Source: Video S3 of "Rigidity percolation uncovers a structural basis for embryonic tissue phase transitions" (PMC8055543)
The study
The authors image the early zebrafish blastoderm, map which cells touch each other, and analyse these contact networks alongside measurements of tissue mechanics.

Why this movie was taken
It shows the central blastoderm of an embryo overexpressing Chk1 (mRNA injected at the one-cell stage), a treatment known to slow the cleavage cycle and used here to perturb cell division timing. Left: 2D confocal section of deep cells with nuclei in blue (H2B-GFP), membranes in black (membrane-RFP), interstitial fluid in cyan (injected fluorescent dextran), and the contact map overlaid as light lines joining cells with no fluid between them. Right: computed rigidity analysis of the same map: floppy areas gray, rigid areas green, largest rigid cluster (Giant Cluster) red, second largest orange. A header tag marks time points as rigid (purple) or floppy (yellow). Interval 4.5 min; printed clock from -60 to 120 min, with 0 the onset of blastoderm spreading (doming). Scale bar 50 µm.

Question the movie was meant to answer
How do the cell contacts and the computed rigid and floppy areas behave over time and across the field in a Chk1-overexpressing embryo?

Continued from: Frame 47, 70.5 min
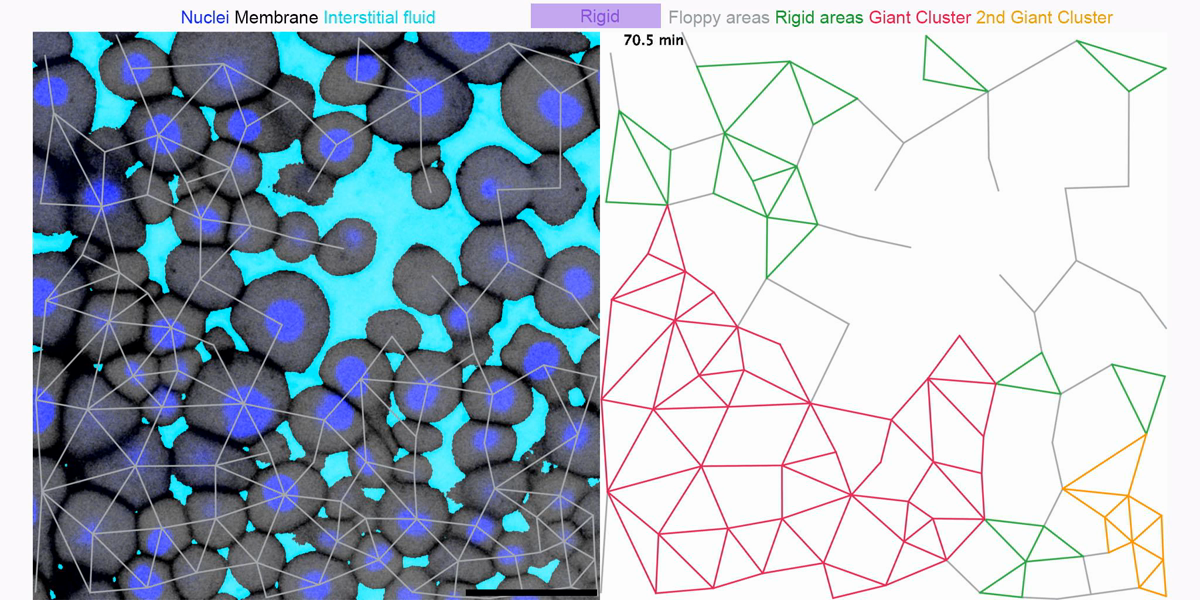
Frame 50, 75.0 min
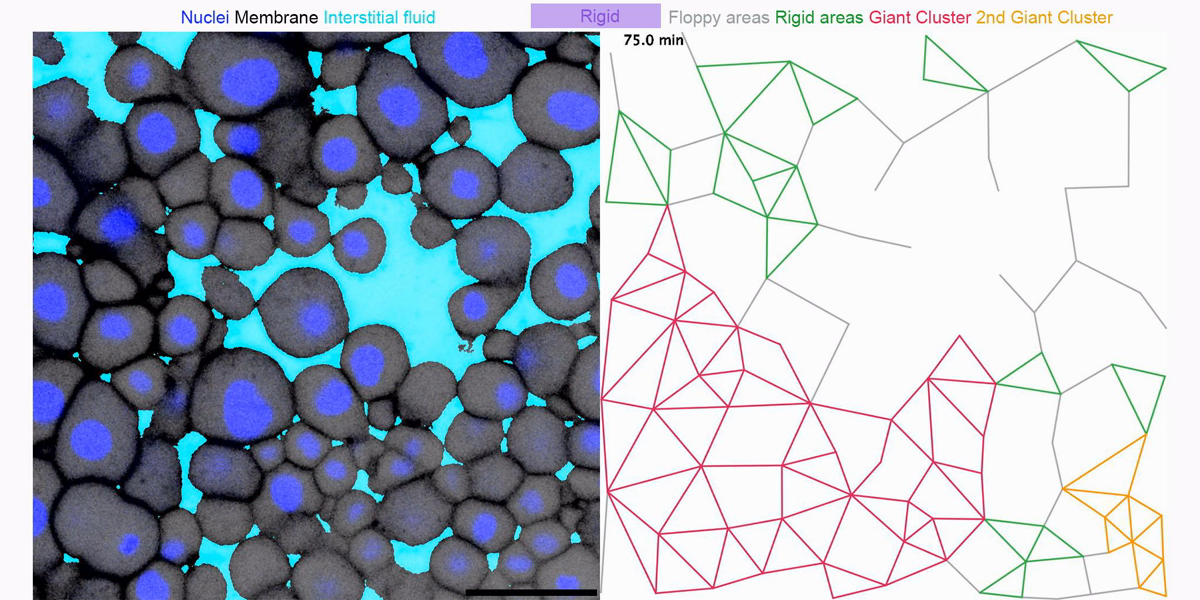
The blastoderm sharpens its split between packed and fluid-rich regions. Among the small cells, many pockets of dextran shrink as neighbours press together, while the pool extends a fluid channel under the chain of cells along its margin. This supports fluid being displaced rather than simply added, though flow through other depths remains possible.

The large rounded cell beside the pool loses its broad attachment to the bigger cell below it. It now only narrowly touches one small, pointed cell and another neighbour, yet keeps a diffuse, round nucleus, again arguing that detachment need not involve mitosis. Farther out, two abutting cells occupy the place of the waisted profile: one has a rounder, larger nucleus, the other only faint H2B signal. Division is now more likely, with the compact nucleus probably expanding into interphase, but two touching cells cannot be excluded.

Small gaps also open among large cells within the former Giant Cluster. The map and rigid tag are carried over from 70.5 min, so their effect on rigidity is unscored.

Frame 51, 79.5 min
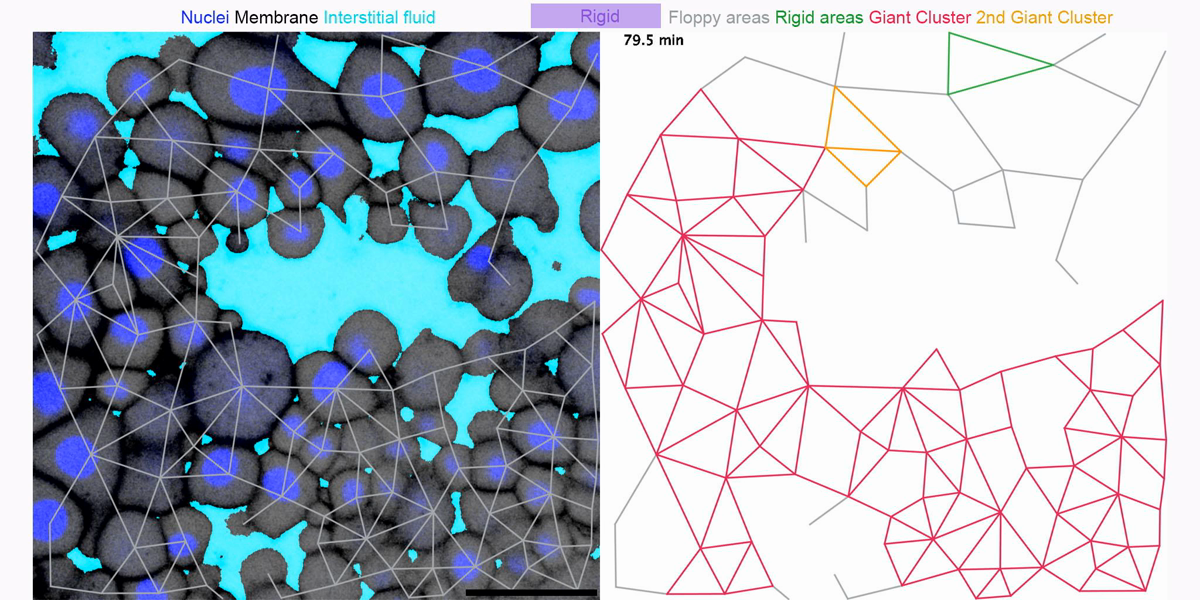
The blastoderm strengthens its rigidity while splitting further: packed cells now form one continuous rigid band along two sides of a larger fluid pool. The fresh map shows the Giant Cluster absorbing the old second cluster among the small cells and extending along the adjoining flank, so it holds about four fifths of all links. Across the pool, cells hang in sparse, floppy chains, and the new second cluster is only a pair of triangles. Tissue-scale rigidity therefore tolerates a large gap, provided contacts elsewhere are well cross-linked.

The pool nearly doubles in area, and dextran's share of the whole section rises from about 14% to 18%, so fluid must also be entering this plane, not only shifting within it. The rounded cell that had been losing its attachments disappears from the pool, as do neighbours bordering it. Having few links, they probably moved out of the section, which would itself leave fluid behind.

The big cell below appears to enter mitosis: its lobed nucleus is replaced by diffuse H2B signal throughout the cytoplasm, consistent with nuclear envelope breakdown, with condensed chromatin probably out of plane. A section missing the nucleus remains possible. It still has many contacts within the Giant Cluster, so mitotic entry need not immediately detach a cell.

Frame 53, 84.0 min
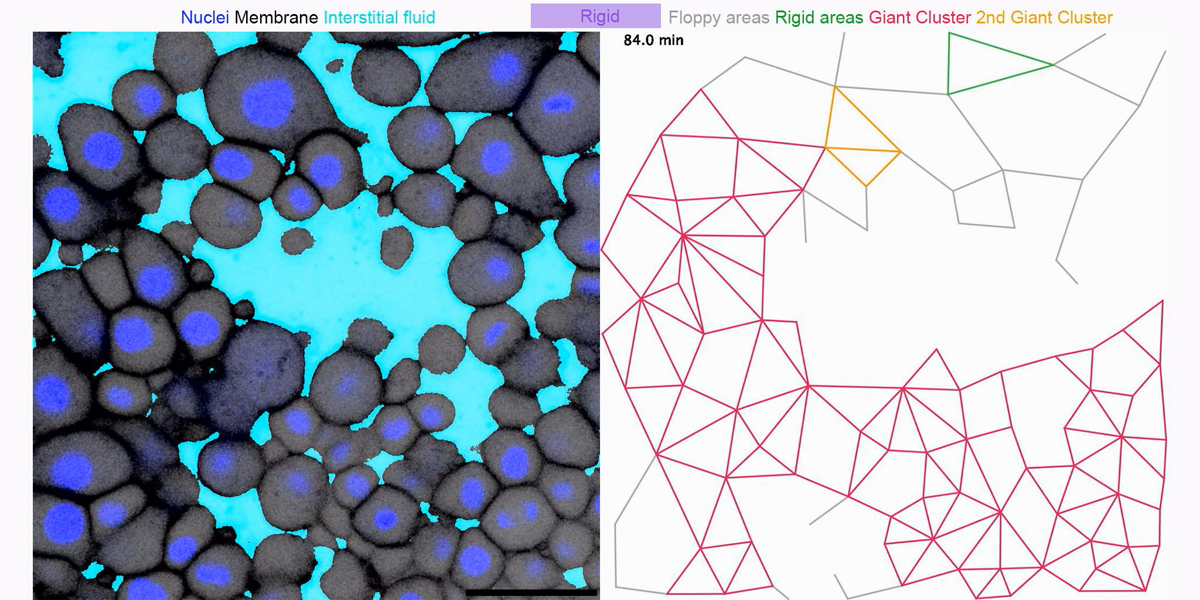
Deep cells lose contacts widely while several divide. The pool branches between cells that were packed at 79.5 min, and many neighbours there round up, so dextran now lines more of their borders. The carried-over map and rigid tag cannot score this, but the frame around the pool is probably weakened: the big cell with diffuse H2B signal, its main hub, is now separated by fluid from the neighbour continuing that frame.

Mitosis is clearer than in recent frames. A large cell far from the hub replaces its lobed nucleus with a metaphase-like plate yet keeps a broad border with its neighbour; a smaller cell beside the pool also carries a plate. Among the small cells, one contains two separate chromatin masses, probably anaphase or telophase. Division may contribute to loosening, but many rounded cells have interphase nuclei, so reduced adhesion is also plausible.

At the pool's margin, two cells dwindle to isolated, nucleus-free profiles, probably their caps as they leave the section. Such movement could account for some lost contacts.

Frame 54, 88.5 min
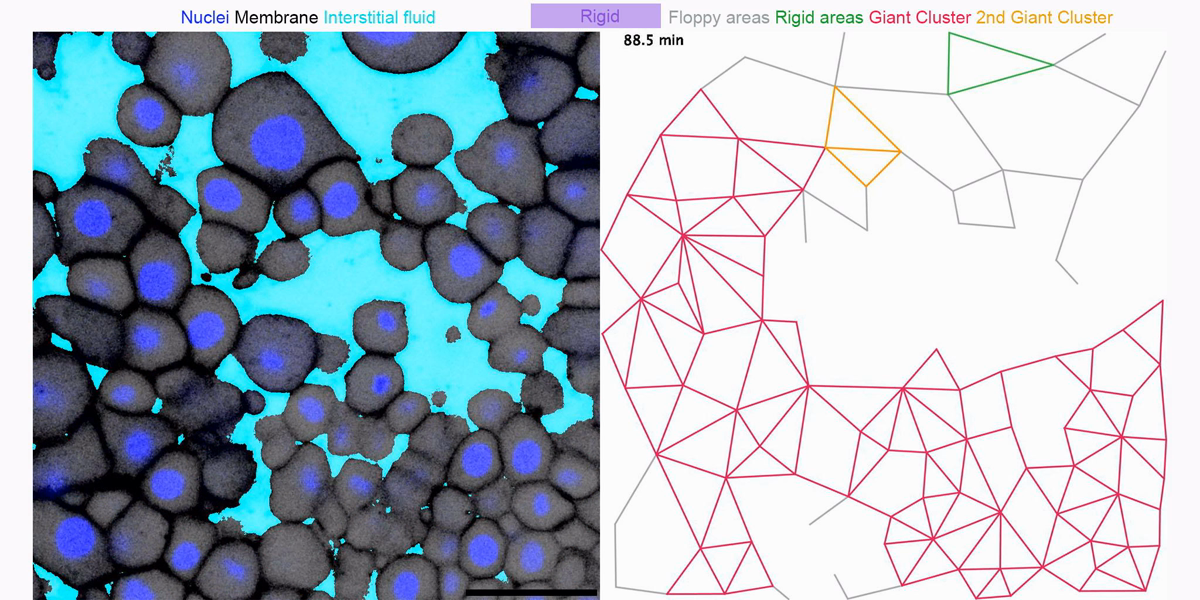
The blastoderm is producing smaller cells as divisions finish, and it recompacts only locally: dextran reaches its largest share yet, about 22% of the section. The small cell beside the pool that held a plate at 84 min is replaced by two touching cells with compact nuclei, spaced across the former plate, so it probably completed division within one frame. Nearby, two similar cells replace one larger cell and a cap; this may be another division, or the cap's cell entering the section. The former hub keeps diffuse cytoplasmic H2B signal but now shows a blurred chromatin mass, consistent with mitosis or early nuclear reassembly.

The two isolated caps in the pool now have larger profiles touching marginal cells. They had therefore not left the section as I suggested, and shifting depth can both remove and restore apparent contacts. A large cell and its three neighbours close their gap, and the small cells farthest from the pool halve the dextran between them, while wide fluid opens along the outer flank. The tissue is thus polarising into packed and loose ends rather than tightening overall. The unchanged map and rigid tag still date from 79.5 min.

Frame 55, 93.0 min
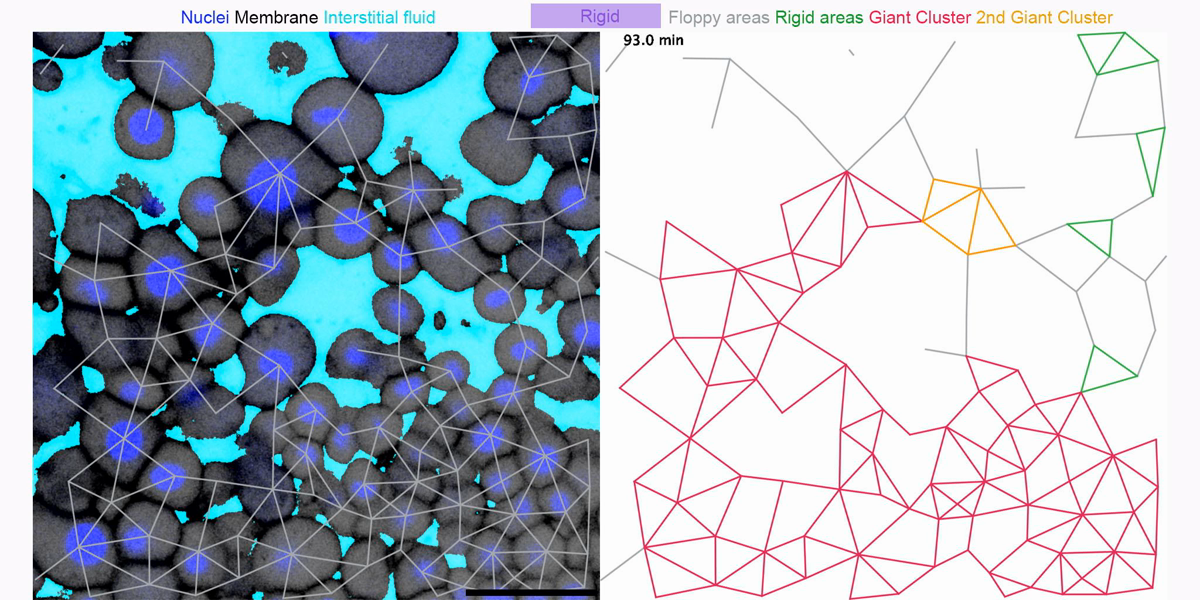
The blastoderm stays rigid while its cells close in on the fluid pool. The large cell above the pool and neighbours below it now press together, and a single-file bridge of cells cuts across the former channel, leaving a smaller pocket of dextran. The fresh map scores that bridge as floppy, since a lone chain resists little shear.

The Giant Cluster spans the packed small cells, the adjoining flank and now the large cell, which acts as a hub. The second cluster hinges on it through one shared cell. The old hub rounds up and keeps only a few links, yet the cluster persists around it, so it was less critical than I suggested at 84 min. Its chromatin is now a larger, more compact nucleus, favouring reassembly, though focus could contribute.

A rounded cell with elongated, dense chromatin and diffuse cytoplasmic H2B signal now abuts the large cell; it may be in mitosis and probably entered from another depth. The outer flank remains loose, with only isolated rigid triangles.

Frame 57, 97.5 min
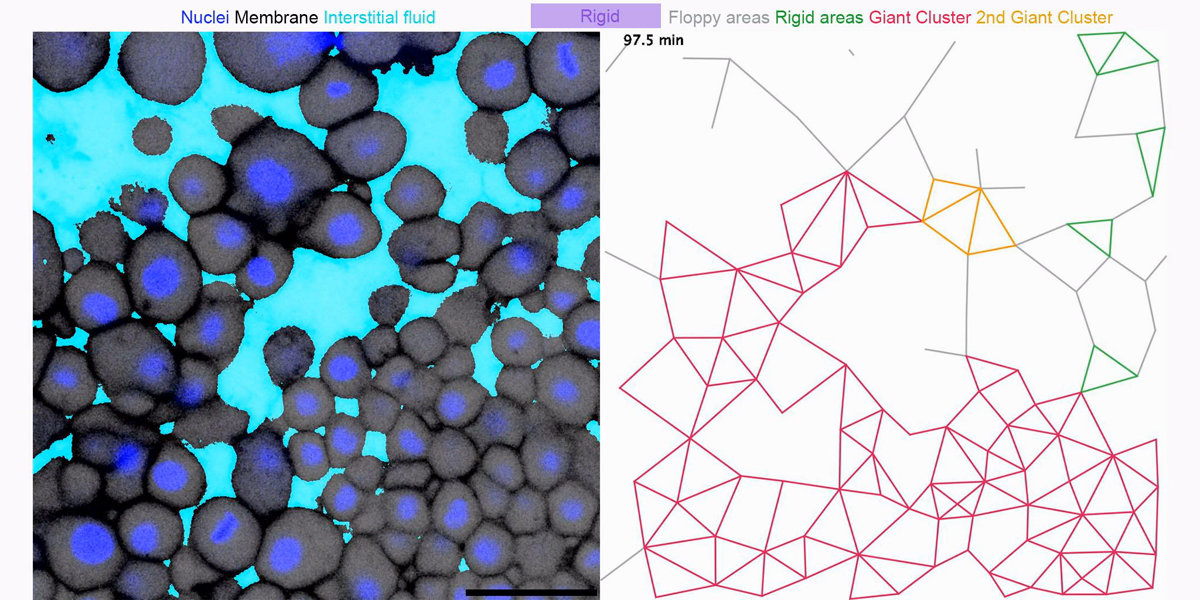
Deep cells lose the weak bridge across the pool while division continues. The single-file chain that crossed the channel at 93 min breaks apart, leaving one small, nucleus-poor profile surrounded by dextran, and fluid now separates the large cell's group from the cells that formed the second cluster. This fits the chain's floppy score, although movement out of the section could also remove links. The old hub shrinks to an isolated profile with faint H2B signal, so it is probably leaving the section too.

The rounded cell with dense chromatin is replaced by two cells meeting along a flat border, supporting the mitosis I suspected; one still touches the large cell, so a probable daughter keeps or quickly regains a contact. Metaphase-like plates appear in two distant cells, one still pressed against neighbours in the packed region, so divisions remain staggered.

The small cells stay compact, and could sustain rigidity despite the break, but the carried-over map cannot score this.

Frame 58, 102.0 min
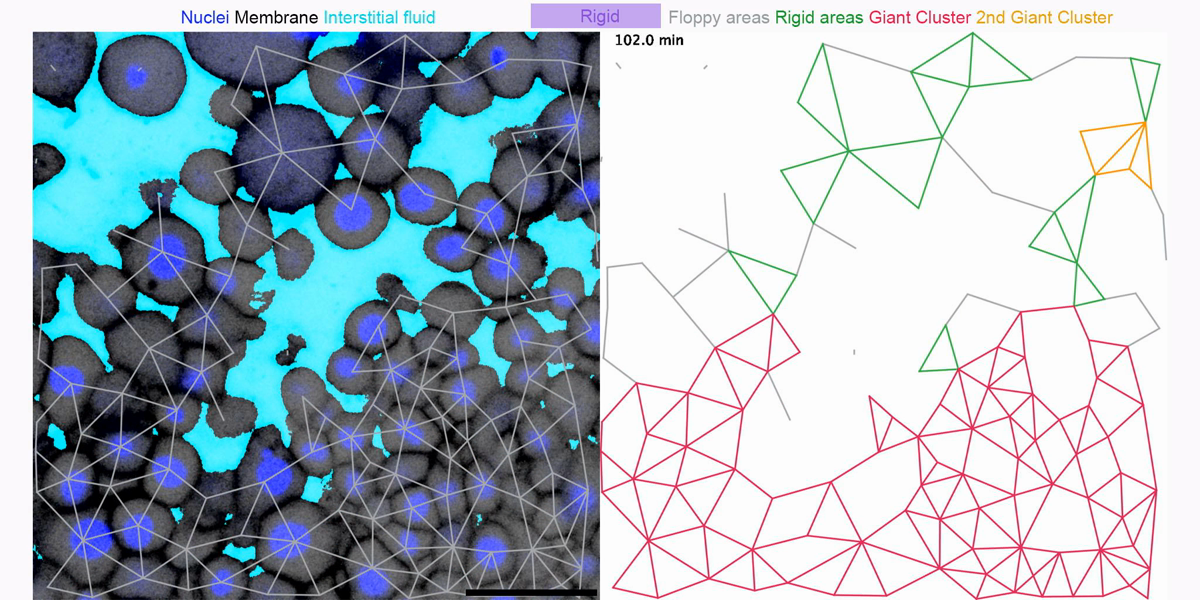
The largest cell above the pool rounds up for mitosis and, with its neighbours, drops out of the Giant Cluster. At 97.5 min it was angular, stretched between broad contacts around a large nucleus; now it is nearly spherical with H2B signal spread through its cytoplasm, consistent with nuclear envelope breakdown. Raised cortical tension probably drives the rounding, since fluid wedges between it and several neighbours and its borders shorten. Yet the fresh map still gives it several links and a few local triangles, because a narrow contact counts like a broad one. This is the clearest case here of mitotic entry weakening adhesion without abolishing it.

Its group now hangs from the tissue by single floppy links, while the densely triangulated small cells and the adjoining lower flank keep the Giant Cluster, and the rigid tag, intact. Losing this hub therefore costs reach rather than overall rigidity. The old second cluster is gone, and a small one forms on the far flank. The isolated profile in the pool shrinks to a scrap, probably leaving the section.

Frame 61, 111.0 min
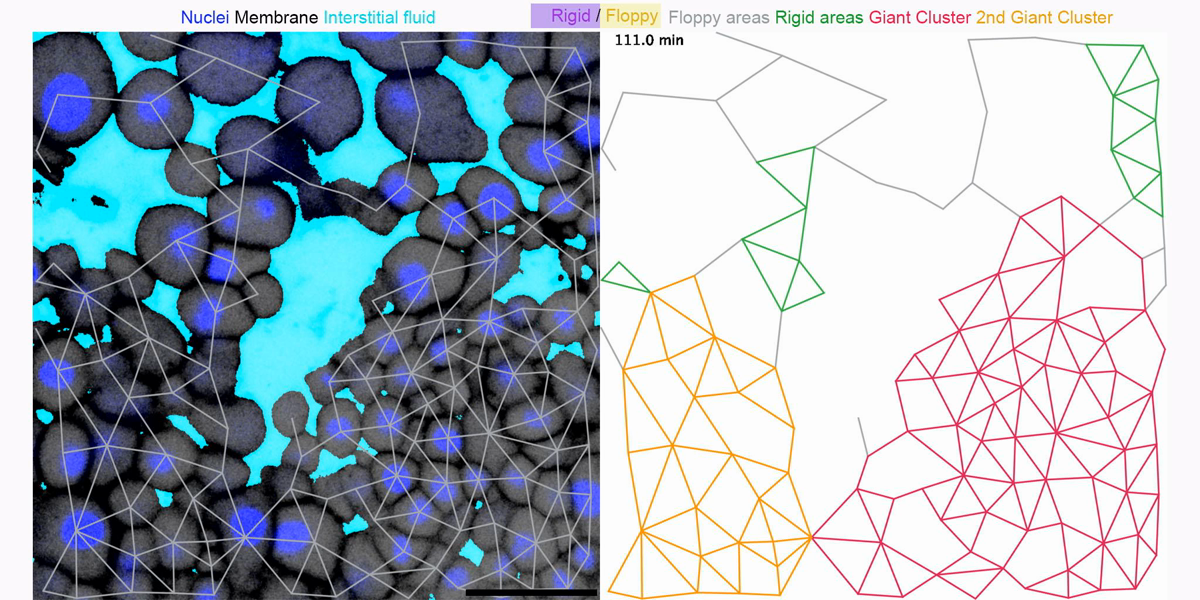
The blastoderm stays densely connected but splits into two stiff blocks, so its tag falls to mixed. The Giant Cluster that ran beneath the pool at 102 min now meets a large second cluster on the adjoining flank through one shared cell. The cells there remain close together, so losing only a few cross-links was probably enough to let the blocks pivot. The break lies away from the lost hub, which limits that hub's role in the split.

Both blocks are tightly packed. The small cells were already almost free of dextran at 102 min; their block now extends along the pool, taking in a larger nucleated cell, while cells low on the flank squeeze dextran from about 5% to 1% of their area. The pool's fluid gathers into a smoother space, consistent with displacement by packing cells.

Beyond the pool, the huge mitotic sphere is gone. Two smaller cells with similarly diffuse H2B signal and no visible nucleus lie on either side of its former centre and are probably its daughters, though neither was tracked. Sparse, floppy chains hold this region. There is no new view between 102 and 111 min, so division and network splitting cannot be ordered.

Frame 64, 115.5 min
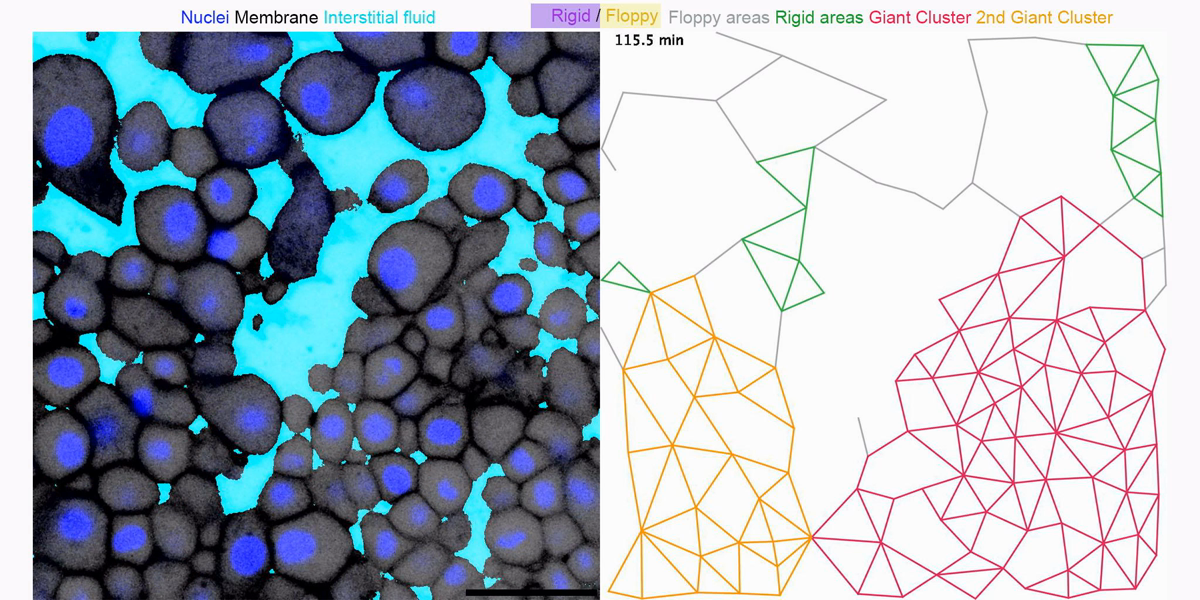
The newest large cells beyond the pool are rebuilding interphase nuclei while their neighbourhood stays loose. Of the two probable daughters of the giant mitotic cell, one replaces diffuse H2B signal with a compact oval nucleus. The other rounds up around a fainter signal with small, separate chromatin spots beside it, possibly a part-assembled nucleus. That both regain chromatin signal within one frame fits mitotic exit and strengthens the daughter reading, although section depth could also reveal a nucleus.

Cells also shift around the fluid. A long, nucleus-free cell profile now extends into the pool, and the chain bridging toward the small-cell block breaks, leaving two rounded, nucleated cells largely ringed by dextran; one lies at the Giant Cluster's former tip. Within that block a pocket widens into a channel beside a cell carrying a metaphase-like plate, and dextran's share among the small cells more than doubles, so compaction has locally reversed. Cells of the second cluster, by contrast, stay closely packed and close several gaps. The map and mixed tag are carried over from 111 min, so the effect on rigidity is unscored.

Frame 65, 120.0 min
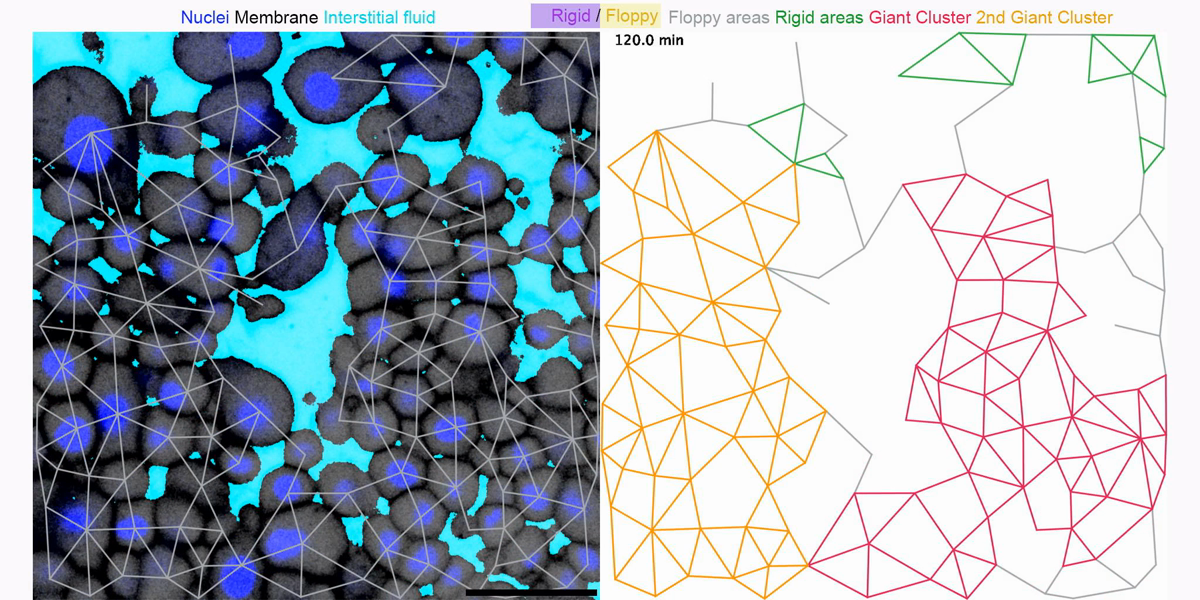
The blastoderm ends the movie as it was scored at 111 min, with two stiff blocks and a mixed tag, but the contacts within each have changed. In the fresh map the second cluster climbs its flank, absorbing formerly isolated triangles and reaching the large nucleated cell, as neighbours there pinch dextran into small pockets. The small-cell block regains its tip, where the isolated nucleated cells rejoin it, but loses outer cells to a fluid channel. The blocks still meet at a single shared cell. The long cell in the pool broadens and completes a chain between them, scored floppy because single-file contacts resist little shear.

Within the second cluster, a many-linked cell now contains two chromatin masses without a visible border between them. It is probably in late mitosis, though overlap with a small nucleated neighbour is possible. If so, division need not break local rigidity.

Overall, this embryo repeatedly crosses its connectivity threshold, with uneven, shifting rigidity.

